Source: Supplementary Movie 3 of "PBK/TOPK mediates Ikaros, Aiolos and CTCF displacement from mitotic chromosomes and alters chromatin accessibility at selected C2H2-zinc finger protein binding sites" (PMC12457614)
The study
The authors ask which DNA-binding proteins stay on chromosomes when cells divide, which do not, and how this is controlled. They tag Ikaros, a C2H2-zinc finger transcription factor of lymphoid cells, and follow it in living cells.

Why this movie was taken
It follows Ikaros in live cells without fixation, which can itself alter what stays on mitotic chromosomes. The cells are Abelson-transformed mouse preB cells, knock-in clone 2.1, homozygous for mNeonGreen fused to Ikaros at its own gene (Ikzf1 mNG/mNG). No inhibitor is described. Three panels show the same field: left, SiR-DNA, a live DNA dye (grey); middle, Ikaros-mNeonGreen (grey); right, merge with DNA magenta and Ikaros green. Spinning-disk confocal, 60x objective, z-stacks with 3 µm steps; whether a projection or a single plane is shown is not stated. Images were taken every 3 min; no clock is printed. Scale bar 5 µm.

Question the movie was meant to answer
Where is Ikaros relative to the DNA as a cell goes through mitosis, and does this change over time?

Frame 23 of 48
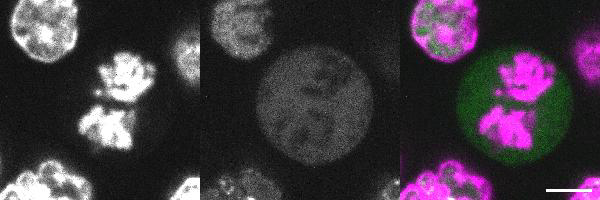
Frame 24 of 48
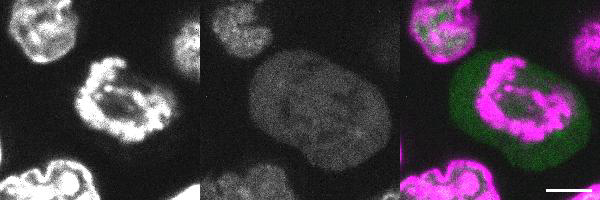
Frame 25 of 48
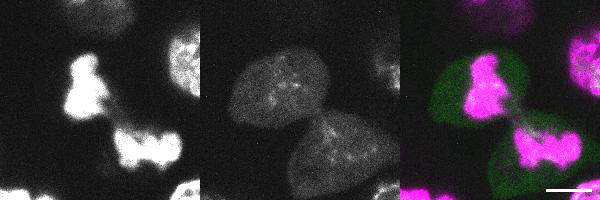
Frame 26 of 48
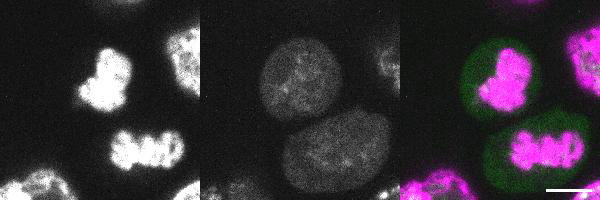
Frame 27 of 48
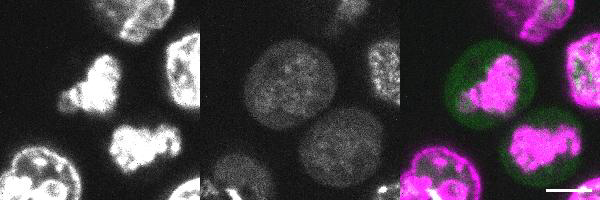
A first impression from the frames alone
Returning Ikaros appears first as discrete spots, which soften while mean enrichment holds. Seen: several small bright Ikaros spots lie over each DNA mass in frame 25, roughly in a row in the lower daughter. They are fewer and softer in frames 26-27, while average enrichment stays near 1.5-1.6 times the cytoplasm. Inference: some loci may be high-affinity entry sites from which Ikaros spreads, or Ikaros may form short-lived assemblies at exit. Pericentromeric repeats are one candidate, but no marker identifies the sites.

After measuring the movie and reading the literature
Returning Ikaros spots fade within nine minutes
In four filmed mouse preB-cell divisions the DNA-binding protein Ikaros returned first as bright spots on the chromosomes, probably next to the centromeres, and the spots lost contrast within 6-9 minutes while Ikaros over the DNA as a whole did not fall relative to the cytoplasm; why they fade is untested.

What cannot be tested comes first: the movies carry no centromere marker, no full volume and no DNA-binding mutant. The sites and the cause of fading are therefore inferred.

What is seen is firm. In Movie 3 metaphase DNA excludes Ikaros (0.61-0.67 of cytoplasm). In frame 25 both daughters carry bright spots. The excess of the brightest tenth of pixels then falls from 0.71 to 0.33 and 0.59 to 0.31 in 6 min, while mean enrichment stays at 1.5-1.6. The three other movies, each a different clone, do the same: 4 of 4 divisions, 8 of 8 daughters. The summed signal standing above the nuclear background also falls in all eight, so the spots are not merely hidden. DNA texture rises meanwhile, against defocus.

Some measurements temper this. The contrast index also scores 0.42-0.70 at metaphase, where there are no spots, so it is meaningful only after return. The brightest pixels partly recover later as nuclei brighten. Spot number could not be measured reliably; I confirm 'softer', not 'fewer'.

The sites are very probably pericentric. The paper says so, citing these movies; its sharper images show it, and PBK loss or inhibition gives the same centromeric spots. My position test agrees in 7 of 8 daughters but only 3 of 4 cells, and Movie 3 is the exception. The timing fits known PBK inactivation at anaphase.

The reader's idea that Ikaros spreads from entry sites is not supported as the main source. In six of eight daughters the nucleus gains at least three times what the spots lose, so most of the diffuse signal must come from elsewhere, probably the dimming cytoplasm. Real loss from pericentric sites remains my favoured account of the fading (about 55%), but centromeres scattering in depth between 3 µm steps would look similar (about 30%). Full-volume imaging with a major-satellite label would separate them.

Focal return is thus the authors' own finding. The fading afterwards I did not find in their text or in the figures showing this experiment, which stop at telophase/cytokinesis. Nor did I see interphase clusters rebuilt: Movie 3 stays flat to its end. This is a reproducible but small addition from four cells, with its cause open and priority uncertain because older Ikaros-centromere papers were not retrieved.

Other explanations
(a) Geometric/optical dilution, about 30%: aligned pericentromeres lie together in one plane in late anaphase and then scatter in z. FOR: 3 µm z steps, nuclei enlarge (Movie 2 upper 1854 to 2616 px, Movie 4 lower 1851 to 2742). AGAINST: DNA texture rises in 8/8 daughters and Movie 3 area grows only 9-13% in the first 6 min. Not excluded; may add to the favoured reading.
(b) Import or uptake of cytoplasmic Ikaros swamping unchanged spots: a contributor to the lower contrast, about 10% as sole cause. FOR: large diffuse gain. AGAINST: absolute spot excess also falls in 8/8.
(c) Short-lived assemblies not tied to DNA sites: about 5%. AGAINST: the centromeric pattern in the paper. No movie tests it.
(d) Noise, bleaching, defocus or repeated frames: under 5%.

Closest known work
Nearest: PMC12457614 (source, opened): same movies; reports focal pericentric return at anaphase/telophase. Left as new: only the loss of spot contrast in the next 6-9 min.
PMC4359306 (opened): PBK/TOPK phosphorylates C2H2 linkers; PBK is dephosphorylated at metaphase-anaphase, linkers gradually in telophase. Fits the timing; the passages read show no live Ikaros.
PMC5023730 (review, opened): PP1/Repo-Man removes H3S10ph so HP1 returns at mitotic exit. Parallel, not Ikaros.
PMC3022755 (opened): ADNP appears off chromatin from metaphase to telophase by antibody, with a staining caveat. Contrast.
PMC5337899 (not opened, abstract): CTCF linker phosphorylation.
Searches 15, 16, 20-22, 28, 29, 33, 34 gave nothing on transient Ikaros spots, but the older Ikaros-centromere papers were not retrieved, so absence in print is not established.

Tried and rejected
Spot counts: threshold-dependent, one rule rising with time. Early tracking lost daughters, repaired with local thresholds and hand seeds. Local Ikaros-DNA correlation: near zero but uninformative with saturated SiR-DNA. Poleward position by discrete maxima: mean near zero in Movie 3 and in one Movie 1 daughter; intensity weighting clearer but also negative for one Movie 3 daughter. Brightest-10% index as a general spot detector: rejected, since metaphase masks score 0.42-0.70 without spots. 'Clusters are rebuilt later': not seen in Movies 2 and 3; Movie 1 upper (0.52 to 0.69) and Movie 4 (0.31 to 0.58) rise somewhat, with gaps. The interphase index of the Movie 3 cell itself is only 0.43, although the paper's images show strong interphase foci.

